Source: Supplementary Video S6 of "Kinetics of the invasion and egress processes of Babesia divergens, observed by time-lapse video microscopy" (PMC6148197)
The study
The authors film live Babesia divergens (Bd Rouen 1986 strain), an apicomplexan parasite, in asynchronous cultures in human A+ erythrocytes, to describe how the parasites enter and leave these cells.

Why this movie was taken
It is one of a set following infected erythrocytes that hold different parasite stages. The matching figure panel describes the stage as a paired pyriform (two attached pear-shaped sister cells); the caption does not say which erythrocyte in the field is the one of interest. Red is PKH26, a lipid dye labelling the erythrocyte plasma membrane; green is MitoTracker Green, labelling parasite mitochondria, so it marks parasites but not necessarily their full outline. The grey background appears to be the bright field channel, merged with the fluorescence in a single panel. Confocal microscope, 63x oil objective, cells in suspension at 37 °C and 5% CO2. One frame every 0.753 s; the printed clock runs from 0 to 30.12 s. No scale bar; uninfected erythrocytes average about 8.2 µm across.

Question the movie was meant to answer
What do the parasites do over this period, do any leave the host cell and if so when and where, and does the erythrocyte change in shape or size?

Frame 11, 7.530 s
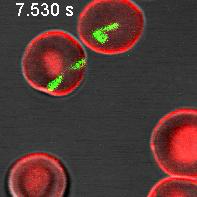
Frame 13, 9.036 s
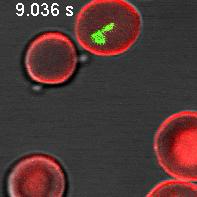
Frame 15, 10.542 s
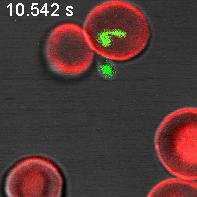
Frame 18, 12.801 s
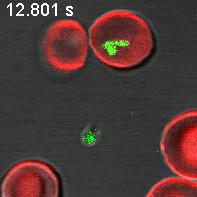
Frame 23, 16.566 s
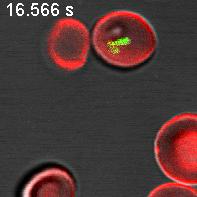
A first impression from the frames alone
Haemoglobin loss looks too slow for parasite-sized holes left open. Bright-field darkness is about half lost at 9.036 s, about three quarters lost at 12.801 s and nearly gone by about 16.6 s. A simple diffusion estimate (rate about 4Da/V, assuming haemoglobin D of about 60-70 µm²/s in dilute solution and V of about 100-140 µm³) suggests that a parasite-sized hole would empty the cell in around half a second. The slower phase after 9 s fits a total opening only of the order of 0.1 µm in radius. The breaches may therefore close or constrict behind each parasite, or the leak may run through small pores separate from the exit sites. The loss also looks biphasic, fast first and then slow. Bright-field darkness is only a rough proxy for haemoglobin, so this is an order-of-magnitude argument.

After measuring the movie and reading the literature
Emptied host cell fades over several seconds
When two Babesia parasites burst out of a red blood cell, the cell's bright-field contrast fades over about seven seconds, perhaps slower than two fully open parasite-sized holes should allow, but the gap is too small and the signal too indirect to show that the holes close.

The claim that the exit holes close cannot be tested with these movies: none measures haemoglobin absorption, tracer entry or membrane ultrastructure. What can be seen is how fast the host's contrast fades.

In this single event, host darkness falls from about 19 grey levels to 9.5 at 9.0 s, about 4 at 12.8 s and the floor by about 17 s, while the infected neighbour stays level. One exponential of about 3 s describes it. The slow fade repeats in 4 of 4 other movies measured, so in 5 of 5 events, with time constants of roughly 1.5-5 s.

The biphasic part fails. Two exponentials do not beat one for darkness. A fast step appears only in darkness times area fitted from frame 12, where the host rounds up.

Whether fading starts before exit is also unsafe. A masked median says 17-26% was lost at frames 11-12, but a whole-core mean shows no loss until frame 13. In S13 the host rounds and loses its halo with MitoTracker still inside, yet interior darkness did not fall until exit. S8 and S2 fade only with exit.

The argument that loss is too slow for open parasite-sized holes is weaker than stated. The rate used is for a one-sided absorbing disc; a hole joining two fluids passes half as much. With assumed volumes and diffusion constants, the measured tail implies a combined radius of 0.2-0.5 um rather than 0.1 um. Two open 0.5 um holes would be about 2-5 times too fast, one roughly right. Nor is bright field a clean measure: in S2 the host interior was never dark and only edge contrast decayed.

Retained parasites cut both ways. In S3 a sister merozoite stays in the ghost for about 50 s, as closure predicts. In S9 a last merozoite gets out about 20 s after the first, which closure does not predict.

The source paper reports falling optical density and speculates about haemoglobin release, without kinetics; Fig. 4a stops at 9 s. The nearest paper, on the same species, shows that the host is permeabilised, rounds and stays intact even when drug-treated parasites cannot leave. What is left as new is only a rough opening size from a proxy. Absorption imaging near 415 nm at 20 frames/s or faster, with graded dextrans outside, would decide.

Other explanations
Rivals 1-3 and 5 are variants of the best explanation, not exclusive.
1. Exit wounds constrict or reseal (about 30%). For: slower than two open holes here; in S3 a sister merozoite stays in the ghost about 50 s, to the end of the movie; S2 also keeps one. Against: one open hole fits; S8 is fast; in S9 a last merozoite still gets out about 20 s after the first exits; in S8 the second leaves 1-2 frames after the first; retention may reflect slack membrane, as the authors suggest.
2. Small pores separate from exit sites (about 30%). For: in PMC12872469 cytochalasin-treated parasites permeabilise the host without leaving; in S13 the host rounds and loses its halo by 15 s with MitoTracker still inside, exit at 16 s. Against: S13 interior darkness did not fall before exit (4.5-5 baseline, 6.1, 5.1, 5.1 at 13-15 s, 3.6 at 16 s); S8 shows 26.8 with parasites in and 17.1 only with one outside; S2 falls only from the first exits; in S6 the early loss depends on the measure.
3. Parasites plug wounds (about 10%). For: in S8 one stays at the exit site to about 10.5 s. Against: S8 is the fastest fade; in S6 both are off within 1-2 frames.
4. Optical only: rounding and focus (about 15% as main cause). For: edge blurs in f14-f18; S2 interior not dark. Against: 5 of 5 events fade and stay faded.
5. Contraction-driven jet then diffusion (about 10%). For: PMC10097772. Against: one exponential fits darkness; no plume noticed, not measured.

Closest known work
Nearest: PMC12872469 (opened, passages; B. divergens egress, 2026). Same: same species, the host rounds up, which they attribute to permeabilisation, parasites escape 1 +/- 2.4 s later (n=28), phalloidin shows a permeabilised but intact host, and cytochalasin D-treated parasites permeabilise without leaving. Differs: no haemoglobin decay rate or opening size in passages read. What is left as new here: only a rough fade time in five events and an order-of-magnitude opening estimate.
PMC10097772 (opened, passages; electroporated human erythrocytes): about 55% of cytosol ejected in about 1 s, contrasted with slow diffusive efflux; no parasite.
PMC5824807 (opened, passages; P. berghei gametocytes): single stabilised pore before escape; no efflux rate in passages read.
PMC5612957 (abstract only): P. falciparum perforates the erythrocyte membrane shortly before egress.
PMC6148197: source paper, passages read.

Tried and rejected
Whole-core mean was affected by the bright dimple (red-blue correlation about 0.77 before egress) and gave no loss before f13; the masked median gave early loss. I therefore dropped the claim that fading clearly precedes exit.
S13 as evidence for early leak: weakened, since interior darkness did not fall before exit; only shape and halo changed.
S13 fit depends on start frame and its signal is only about 5 grey levels.
S2 tracker jumped between ghost and touching neighbour; replaced by a fixed edge sector, in which a few frames are spikes from the parasite.
In S8 and S13 the neighbour chosen by the tracker changed area in some frames (touching cells merged or cut), so those controls are coarse.
Biphasic model rejected for darkness. Literature search in a check gave nothing closer.

